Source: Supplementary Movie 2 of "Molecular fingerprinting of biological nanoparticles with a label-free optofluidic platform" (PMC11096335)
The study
The authors combine inline holographic microscopy with PDMS microfluidic chips, using lipid coatings on the glass floor of the channels as the base for antibody capture of single nanoparticles such as extracellular vesicles. They compare ways of preparing the coating.

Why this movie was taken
It follows one preparation in real time inside a channel. Synthetic liposomes (POPC with 1% biotinylated lipid), made by bath sonication and 100-3000 nm in size, are flowed over clean glass; there are no cells. Imaging is label-free, in reflection with 455 nm light. Grey level is interferometric contrast (display range -0.04 to 0.03) between light scattered at the surface and light reflected from the glass/water interface; no dye is used. Particles, surface roughness and defects can all give diffraction-limited spots. Single panel, a zoomed area of 31.2 x 31.2 µm, recorded at 1 Hz. The header shows a clock (read as min:s, 00:00 to 01:43) and the current flow step, such as "Flow Buffer" or "Buffer Rinse". The stated scale bar is 10 µm.

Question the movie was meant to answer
How does the glass surface change over time as the solutions pass over it, and what does it look like at the end?

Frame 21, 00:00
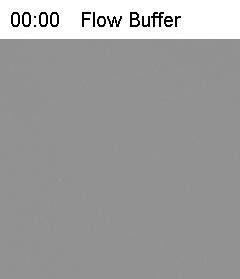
The system is a bare glass floor under flowing buffer, ready to meet liposomes: closed POPC bilayers in which about 1% of the lipids carry biotin. POPC is zwitterionic, so van der Waals attraction can hold its vesicles on clean, hydrophilic glass. In other work, adsorbed vesicles flatten under adhesion, and if tension overcomes the membrane's cohesion they rupture into bilayer patches, whose exposed edges help open neighbouring vesicles until the patches merge into a fluid sheet about 4-5 nm thick, resting on a thin water film. Vesicles may instead stay intact, and size matters: this preparation spans 100-3000 nm, and large or multilamellar vesicles may spread differently from small ones. Biotin in the coating would offer sites for streptavidin-type linkers and then capture antibodies, so leftover vesicles would matter, since they scatter much as captured extracellular vesicles would. The experiment asks which outcome this preparation gives.

At present no lipid is detectable on the glass. Contrast is nearly even across the field, with no distinct diffraction-limited spots or patch edges, as expected during "Flow Buffer". If this frame helped set the background reference, fixed roughness would be cancelled, so flatness shows a clean baseline rather than perfectly smooth glass.

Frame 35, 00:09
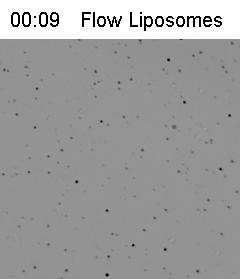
Liposomes have reached the glass and are sticking to it one by one. The first few appeared by 00:04, just after the switch to "Flow Liposomes", and by 00:09 well over a hundred spots are scattered across roughly 970 µm². Most hold their positions from second to second despite the flow, so these vesicles are adsorbed rather than passing by. Supply from the stream probably sets the landing rate, since most of the glass is still free.

The vesicles scatter very unequally, from faint to strongly dark spots, as expected of a preparation so mixed in size, though lamellarity and height above the glass also affect contrast. One broader spot may be a large vesicle or a small cluster.

No growing patches or advancing edges are visible, so most vesicles are probably still intact. In other work on glass, rupture often waits until vesicles are crowded. Small bilayer patches from early ruptures could escape detection here.

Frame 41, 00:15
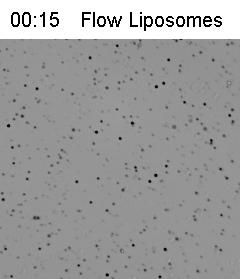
Adsorption continues without an obvious slowdown: the number of resolvable vesicles on the glass has nearly tripled in six seconds, from about 140 to 380. Newcomers fill open glass throughout the field at a fairly steady 40-50 per second while nearly all earlier arrivals stay put, so attachment still far outpaces release. This is consistent with arrival from the stream, rather than a shortage of free glass, setting the rate.

Strongly scattering vesicles are now more numerous and often appear within a single second, as expected when large or multilamellar liposomes land whole. Near the right edge, one object turned brighter than background at 00:14, then ring-like by 00:15. It may be a large vesicle, whose size and height shift the phase of its scattered light; settling or deformation could explain the change, but rupture is not established.

Vesicles present at 00:09 keep the same contrast at 00:15, so once landed they do not flatten progressively by an amount this imaging can show. No bilayer patches or spreading fronts are visible. A vesicle's nearest visible neighbour is about 0.9 µm away on average, so most still stand apart, and crowding has not yet driven widespread rupture.

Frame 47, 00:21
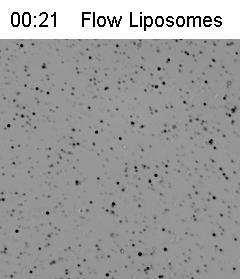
Liposomes are still being added to the glass, and attachment still outweighs loss, but the deposit remains a population of separate vesicles rather than a membrane sheet. Strongly scattering arrivals are more common. One vesicle appears at moderate contrast at 00:17 and darkens by 00:18, perhaps because it landed partway through an exposure or settled closer to the glass.

Some new arrivals lie beside or over occupied sites: one faint spot abruptly darkens at 00:16 and gains a neighbour at 00:17, and an irregular cluster forms near the right edge from about 00:19. At this density chance overlap could explain these, so they do not establish vesicle attraction or fusion. A close pair leaves its site at 00:16 after holding there for only about three seconds, so it had attached briefly rather than passed by; detachment or local rupture could have removed it.

Nearly all strong scatterers from 00:15 keep their position and contrast, so they have probably not ruptured. The ring-like object near the right edge persists too, making its earlier change a lasting one. No spreading fronts are visible.

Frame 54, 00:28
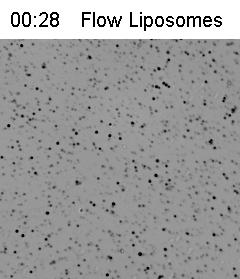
Liposome adsorption still exceeds loss, adding both faint and strongly scattering vesicles, and the glass still carries separate vesicles rather than a visible sheet. Some new arrivals land next to occupied sites, including a short row of three strong scatterers in the upper half. Crowding is therefore rising locally, though chance could still produce such neighbours.

Attachment is not always final. Left of centre, a strong, elongated object, probably a large vesicle or touching pair, appears at 00:26, weakens at 00:27 and is gone by 00:28. Detachment in the flow would explain this; rupture is also possible, but no expanding patch is seen. By contrast, a vesicle just below it lands at 00:23, is darker by 00:25 and then stays, perhaps settling or gaining a second vesicle.

A roughly 3 µm area nearby remains almost vesicle-free. That could be chance, or glass already covered by a thin bilayer that resists adsorption; contrast alone does not decide. Most strong scatterers persist, arguing against widespread rupture.

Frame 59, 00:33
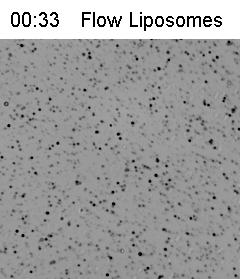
Liposomes are still landing, but loss of strongly scattering vesicles is now more evident. The short row of three in the upper half holds through 00:30, fades at 00:31 and is gone by 00:32, with most of the pair beside it. Because these neighbours disappear together, cooperative rupture is a plausible reading: one opening bilayer edge could destabilise adjacent vesicles, leaving membrane too thin to stand out. Joint release into the flow would look much the same, and no spreading edge is visible.

A strong vesicle left of centre also disappears at 00:31. Nearby, another leaves its site at 00:32 as a similar spot appears about 1 µm away, against a neighbour. The vesicle may have slid or rolled there, implying weak adhesion, or a new one may have landed.

Near the left edge, a large vesicle probably lands at 00:31 and turns ring-like by 00:32, resembling the earlier ring-like object. Most vesicles elsewhere stay separate, so any rupture is local.

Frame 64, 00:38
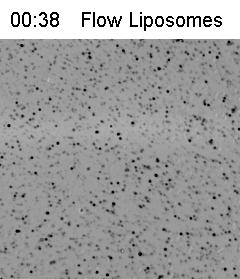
Liposomes still accumulate, but more slowly overall, because landings and losses now nearly balance for the faint ones. Strongly scattering vesicles continue to build up, from about 290 to 340 in five seconds, and more than nine in ten of those present at 00:33 keep their place and contrast, so widespread rupture has not begun.

The large vesicle near the left edge, ring-like at 00:34, is gone by 00:35, so unlike the ring near the right edge it was short-lived. Left of centre, an established strong vesicle or cluster is only slightly weaker at 00:35 and gone by 00:36. A new spot of similar strength appears about 2 µm from that site at 00:36 and then stays, so the vesicle may have slipped along the glass; a rupture coinciding with a fresh landing would look the same. The nearby vesicle-poor area, about 3 µm across, now includes the vacated site, as expected if bilayer there resists adsorption, although isolated vesicles still settle in or beside it.

A broad lighter band crosses the field only at 00:38. It has no sharp edge and the vesicles within it persist, so an optical or flow disturbance is likelier than a membrane front.

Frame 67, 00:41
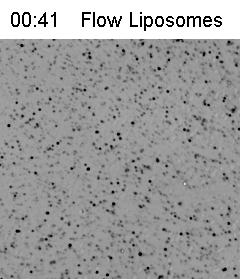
Vesicles have now disappeared together from one area, the strongest sign so far of cooperative rupture. Landings continue through 00:40, including a strong scatterer left of centre and another beside an existing vesicle right of centre. Then, within one second, several established strong vesicles just right of and below centre vanish along with many faint neighbours, leaving a smoother area of very roughly 8 by 3 µm.

Bilayer probably spread there, its edge opening adjacent vesicles and leaving a film too thin to stand out. A large liposome bursting on landing could also have supplied it: a 3 µm vesicle carries about 28 µm² of membrane. Shear or a passing object could have swept the area instead, and no front is resolved. A small bright spot appears inside as the vesicles vanish, perhaps a lipid remnant or a new particle.

A cluster farther up also disappears by 00:41. Elsewhere most vesicles persist, so the coating is still patchy.

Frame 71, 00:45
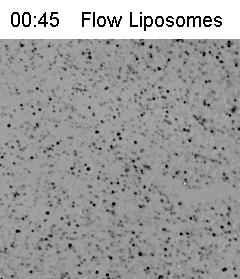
The cleared area below and right of centre now looks more like a bilayer patch than swept glass. By 00:42 it shows a smooth, slightly darker strip, about 7 by 1.5 µm, reaching toward the right edge with a distinct scalloped border, the first resolved patch edge. No visible vesicle sits in its core through 00:45, although they keep landing along its margin and across the field. A thin zwitterionic membrane that resists adsorption would explain this, but bare glass of that size would have collected only a few vesicles in the time, so the evidence is suggestive. The strip's grey level is too close to its surroundings to identify lipid. It is also smoother than the gaps between vesicles elsewhere, so those gaps may hold liposomes too small to resolve, although fringes from neighbours add texture too.

The vesicle-poor zone also extends back toward the centre: one strong vesicle is lost there by 00:42 and another by 00:44. The patch edge probably opened them, although release into the flow is not excluded. The strip itself changes little after 00:43, so rapid rupture has given way to slow or stalled spreading, perhaps limited by local lipid supply.

Elsewhere turnover continues, with a strong vesicle near the right edge gone by 00:44. Most of the glass still carries separate vesicles.

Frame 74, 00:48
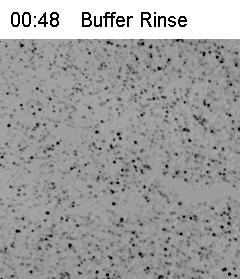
Rupture or loss now exceeds landing in several places, and at 00:48 the total on the glass starts to fall after reaching its highest count, about 950 visible vesicles, at 00:47. The bilayer patch is growing again: between 00:46 and 00:47, its smooth strip below and right of centre widens toward the centre and takes in faint vesicles along its upper margin. This supports edge-driven opening of neighbours and means the earlier slowdown was temporary. The small bright spot beside it fades at 00:46 and is gone by 00:47-00:48, so it was not a lasting remnant.

Similar losses occur away from the strip. In the upper right, a small group disappears at 00:46, leaving a smooth gap, and the irregular cluster near the right edge goes at 00:47. By 00:48 several strong scatterers below and left of centre are also gone, and the glass there is smoother. Local bilayer formation fits these clearings, though detachment could contribute.

"Buffer Rinse" appears only at 00:48, so it does not explain the earlier losses. New spots still appear then, probably from liposomes remaining in the channel. Many vesicles remain intact.

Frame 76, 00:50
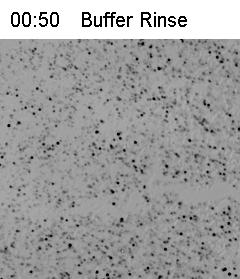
Vesicle loss now outpaces arrival across the field, so the deposit is shrinking, though not yet abruptly. In each of these seconds about a hundred visible vesicles go, including 16-20 strong scatterers, much as at 00:48. A strong vesicle near the lower centre vanishes at 00:49; by 00:50 a strong scatterer at the upper left, a pair in the upper right and many faint vesicles across the left half follow, leaving larger smooth areas.

At the inner end of the bilayer strip, a diagonal row of faint vesicles and an elongated neighbour thin out, so the smooth zone reaches further toward the centre. Edge-driven rupture fits these losses next to the patch. The scattered ones could be separate ruptures or detachment, and the rinse can no longer be excluded as a contributor.

Some strong new spots still land on the left and near the centre, so residual liposomes probably remain in the stream. One strong vesicle persists inside the smooth area below centre: surrounding membrane, if present, does not guarantee rupture.

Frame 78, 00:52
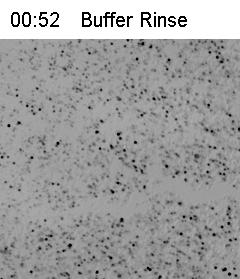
The lipid-covered area is probably becoming continuous as vesicles keep opening along its edges. The isolated strong vesicle in the smooth area below centre, noted at 00:50 as a survivor, is gone by 00:51, so it had only resisted for a while. The vesicle pair between that area and the strip on the right follows by 00:52, leaving a nearly unbroken smooth band. This fits two bilayer patches joining, although contrast cannot show whether their lipids mix.

Losses elsewhere are scattered rather than led by one front. In the upper right, several strong scatterers vanish within a second, while another weakens before disappearing and a nearby cluster thins in steps. Staggered rupture could explain this, as could loosening and release during the rinse.

A few spots still appear, including one near the left edge at 00:51 and one in the upper left at 00:52. Many strong vesicles hold their places near the centre and below, so the coating remains incomplete.

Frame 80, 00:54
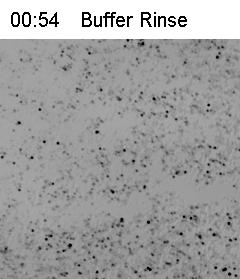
Vesicle loss is spreading faster than any single patch edge, and the upper and left parts of the glass are turning into smooth, vesicle-poor areas. By 00:53 a strong pair near the centre, a broad scatterer right of centre and two vesicles in the upper right are gone. By 00:54 many faint vesicles across the upper left have followed. The dense row near the centre weakens at 00:53 and is mostly lost a second later.

The lower third thins much less. Rinse flow should be nearly uniform over 31 µm, so this unevenness favours local rupture, probably from several bilayer patches growing at once, over simple wash-off. Differences in adhesion could still make release patchy, and no front is resolved between frames.

Some strong vesicles persist in the cleared areas, perhaps larger or multilamellar ones that resist opening. A few spots still arrive: one below centre at 00:53 stays, and others appear at 00:54.

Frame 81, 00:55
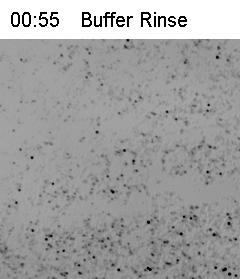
The remaining strong scatterers are now being lost too, so the upper and left areas are becoming smoother within a single second. In the upper half, the compact cluster at the top, a broad scatterer and a strong vesicle toward the right all vanish. On the left, four isolated strong vesicles go together, so the resistance suggested at 00:54 was short-lived for them. Because they stood apart in cleared areas, an advancing edge of bilayer could have opened them, but release from a membrane that holds them only weakly is equally plausible.

Some sites dim rather than empty: a small group in the upper left and a pair just above the smooth strip become faint. Each frame averages most of a second, so a vesicle that goes partway through it would look dim in that frame; loss of only the largest member of a cluster would too. Flattening is possible but not needed.

Dense vesicles persist in the lower third, with a few losses, so coating still lags there. A few spots appear, including one near the left edge. Another lies about 0.7 µm from a vacated site, either a new arrival or a vesicle that moved.

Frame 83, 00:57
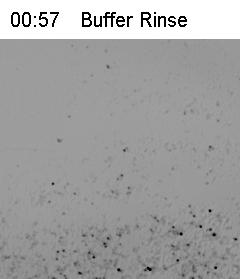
Vesicle clearance now sweeps through most of the field, probably as bilayer patches merge and their combined edges open the remaining liposomes. It is spatially ordered: by 00:56 the top and upper left lose most faint and many strong vesicles, then by 00:57 the upper right and middle follow, including a strong elongated object near the centre. What remains is a dense band in the lower quarter, bordering the smooth area along a roughly straight limit that has moved only about 1-2 µm. Fresh buffer in the main stream would cross 31 µm far faster than this, so second-scale progression fits self-propagating rupture better than simple wash-off, though release from weak adhesion may add to it.

Most strong vesicles vanish between one second and the next. A minority look dim in a single frame first, such as one at the top of the dense band, as expected if they go partway through the exposure; that does not show slow flattening. A few strong ones survive in the cleared zone, and isolated new spots land there and in the band at 00:56-00:57, so leftover liposomes still reach the surface.

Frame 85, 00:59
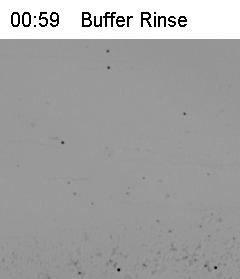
The last dense band of liposomes is now being lost, leaving most of the field smooth, probably as bilayer spreads into the lower quarter. Vesicles in the middle go first: most faint and several strong ones have vanished by 00:58. The band's upper limit then retreats by roughly 4 µm by 00:59, but vesicles also disappear throughout the band. In other work bilayer fronts on planar silica advanced at 1.4 ± 0.3 µm/s [PMC11869362], so several small patches opening vesicles within the band fit better than one moving edge.

Faint streaks of a few micrometres cross the cleared area from 00:58, showing vesicles carried close to the surface. Only about ten are seen at a time, whereas some 270 vesicles vanished from that area between 00:55 and 00:57. At a few micrometres per second released vesicles would take many seconds to leave, so most were probably opened rather than set drifting along the floor, although any lifted well into the stream would be missed.

Some strong scatterers in the band lag behind. A touching pair near the bottom holds through 00:58 and is gone by 00:59, and two others remain unchanged. In the cleared area a few spots darken, and one at the left shifts by about 0.5 µm. They may be liposomes resting loosely on fluid bilayer, settling or gaining material, although new arrivals at nearly the same sites could look similar.

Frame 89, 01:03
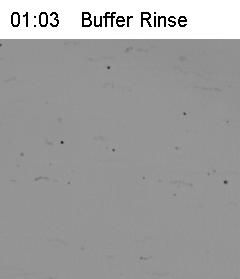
The glass now behaves like a nearly continuous supported bilayer, with leftover liposomes gliding over it. The dense band in the lower quarter is almost empty by 01:00, a one-second collapse consistent with its many small patches merging. One of its two strong vesicles fades at 01:00; the other lasts through 01:01 and is gone by 01:02.

Mobility is now plain. The uppermost strong vesicle, which had settled at its site only at about 00:57, dims slightly at 01:00, smears at 01:01, then travels downstream about 2.5 µm by 01:03. Other vesicles drift the same way at roughly 1 µm/s, and some fifteen at a time leave wavy streaks a few micrometres long, as flow plus Brownian motion would produce during an exposure. Such slow travel places them close to the surface, probably held weakly on hydrated, fluid membrane. Release without rupture therefore does occur, but the drifting vesicles are too few to account for the hundreds lost a few seconds earlier.

Some vesicles stay pinned, one arrives near the centre at 01:01 and holds, and a drifting one near the right edge looks compact and dark by 01:03, perhaps slowing at a defect or unruptured lipid.

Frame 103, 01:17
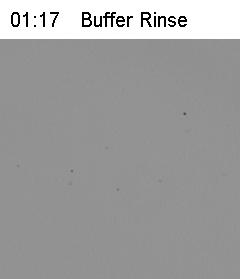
The membrane now sheds nearly all remaining liposomes, and most leave in one abrupt clearing. Through 01:13 more and more vesicles stream past, and one bright object, perhaps a large liposome, creeps downstream about 3 µm in 8 s. Motion pauses at 01:07, when streaks shrink to compact spots, so the flow is not steady. Few of the passing vesicles stay, unlike at 00:15, when the same preparation covered the glass. That is the best evidence that lipid now shields it, since even contrast alone could also mean bare glass.

The compact vesicle near the right edge was not caught after all: it glides on and leaves the field by 01:08. A large, dark vesicle near the centre moves about 0.8 µm to touch a pinned one by 01:12, and both are gone by 01:15.

At 01:14 many strong, compact vesicles crowd the field, some barely moving. One second later most are gone, and several vesicles pinned at constant contrast for ten seconds or more are lost with them by 01:17. Losing mobile and pinned vesicles together points to a brief slowing and then a stronger flush, more than to a stream that gradually ran out; the flow itself is not recorded. About eight mostly faint, fixed spots remain, probably trapped vesicles or defects.

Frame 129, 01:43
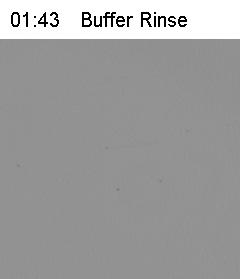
The glass has settled into its end state, most likely a nearly continuous supported bilayer that lets its last weakly held liposomes slide off. Of the two neighbouring spots left of centre, one is gone by 01:19. The other leaves its site at 01:20, and what is probably the same vesicle then wanders downstream about 14 µm by 01:36, roughly 0.9 µm/s, passing over or beside a fixed spot at 01:28 without sticking. Such creeping fits a vesicle riding on a lubricated, hydrated surface. The strongest vesicle, in the upper right, keeps its contrast through 01:22 and is gone by 01:24; release is likelier than rupture if bilayer hides the bare glass and open edges that drive rupture, though contrast cannot decide.

Five faint spots keep their places and contrast through 01:43, about one per 190 µm². They are probably small trapped vesicles or membrane defects. A single vesicle crosses the whole upper field between 01:32 and 01:41 at about 3 µm/s, drawing a short streak in each frame, and a longer, fainter streak passes at 01:43, so a few strays still drift by.

So few fixed scatterers would leave a quiet background for detecting captured vesicles. The movie does not directly test membrane fluidity, pinholes or biotin access.

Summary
Biotinylated POPC liposomes coat the glass by adsorbing as intact vesicles, then probably rupturing and merging into a supported bilayer. The glass starts without detectable lipid (00:00). Vesicles land singly from about 00:04 at a steady 40-50 per second, hold their contrast, and accumulate to about 950 visible vesicles by 00:47, with very unequal scattering as expected of a 100-3000 nm preparation. From about 00:31 losses increasingly accompany landings. At 00:41 a group of neighbours vanishes together, and by 00:42 a smooth patch with a distinct border occupies the site; no visible vesicle settles in its core afterwards. The patch stalls, then widens by 00:47, before "Buffer Rinse" appears at 00:48.

Loss then outpaces landing and accelerates from 00:53. Several vesicle-poor areas grow and appear to join, from the top and the upstream side, leaving a dense band in the lower quarter at 00:57 that is almost empty by 01:00. Rupture at patch edges best explains this order: far fewer vesicles are seen drifting away than vanish. Leftover vesicles glide downstream in growing numbers until 01:14, are mostly swept off within a second, and by 01:43 only five faint fixed spots and a passing streak remain.

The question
The movie answers the visible part clearly. The surface goes from featureless (00:00), to crowded with separate vesicles (00:33), to locally cleared with a smooth strip (00:48), to mostly smooth with one dense band (00:57), and ends nearly free of scatterers (01:43).

It answers what the final surface is made of only partly. A bilayer is the best reading because the strip has an edge and its core stays empty from 00:42 to 00:54 while vesicles land around it, clearing begins before the rinse, and later vesicles drift past with few sticking. The final grey level matches the starting glass, so contrast cannot separate continuous bilayer from clean glass, and fluidity, small pinholes and biotin access are untested.

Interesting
1. The first large clearing takes one second (00:41) and comes when about 0.9 visible vesicles per µm² are present, with only about a tenth of the glass farther than 0.8 µm from one. A critical coverage, as in other work on silica [PMC2680641, PMC11869362], could have been reached locally, or one large liposome may have burst and opened its neighbours. Confidence is low to moderate. Compare extruded liposomes of narrow sizes, and image membrane and content dyes at higher frame rates.

2. Most clearing falls within about 12 s of the rinse label, after the patch had stalled and resumed, and in the upper field it runs ahead on the upstream side. The rinse may speed rupture through shear or an osmotic difference, or patches may simply have reached a critical extent. I am confident of the timing and order, not the cause. Continue liposome flow without rinsing, then vary flow rate, flow direction and buffer osmolarity separately.

3. Vesicles glide at roughly 1 µm/s around 01:03, and probably one again from 01:20 to 01:36, past fixed spots without sticking, while five spots remain fixed to the end. Gliding fits weak contact with a hydrated membrane; fixed spots may be trapped vesicles or defects. Confidence is moderate for weak contact and low for the spots' identity. Test with particle tracking, FRAP and fluorescent streptavidin.

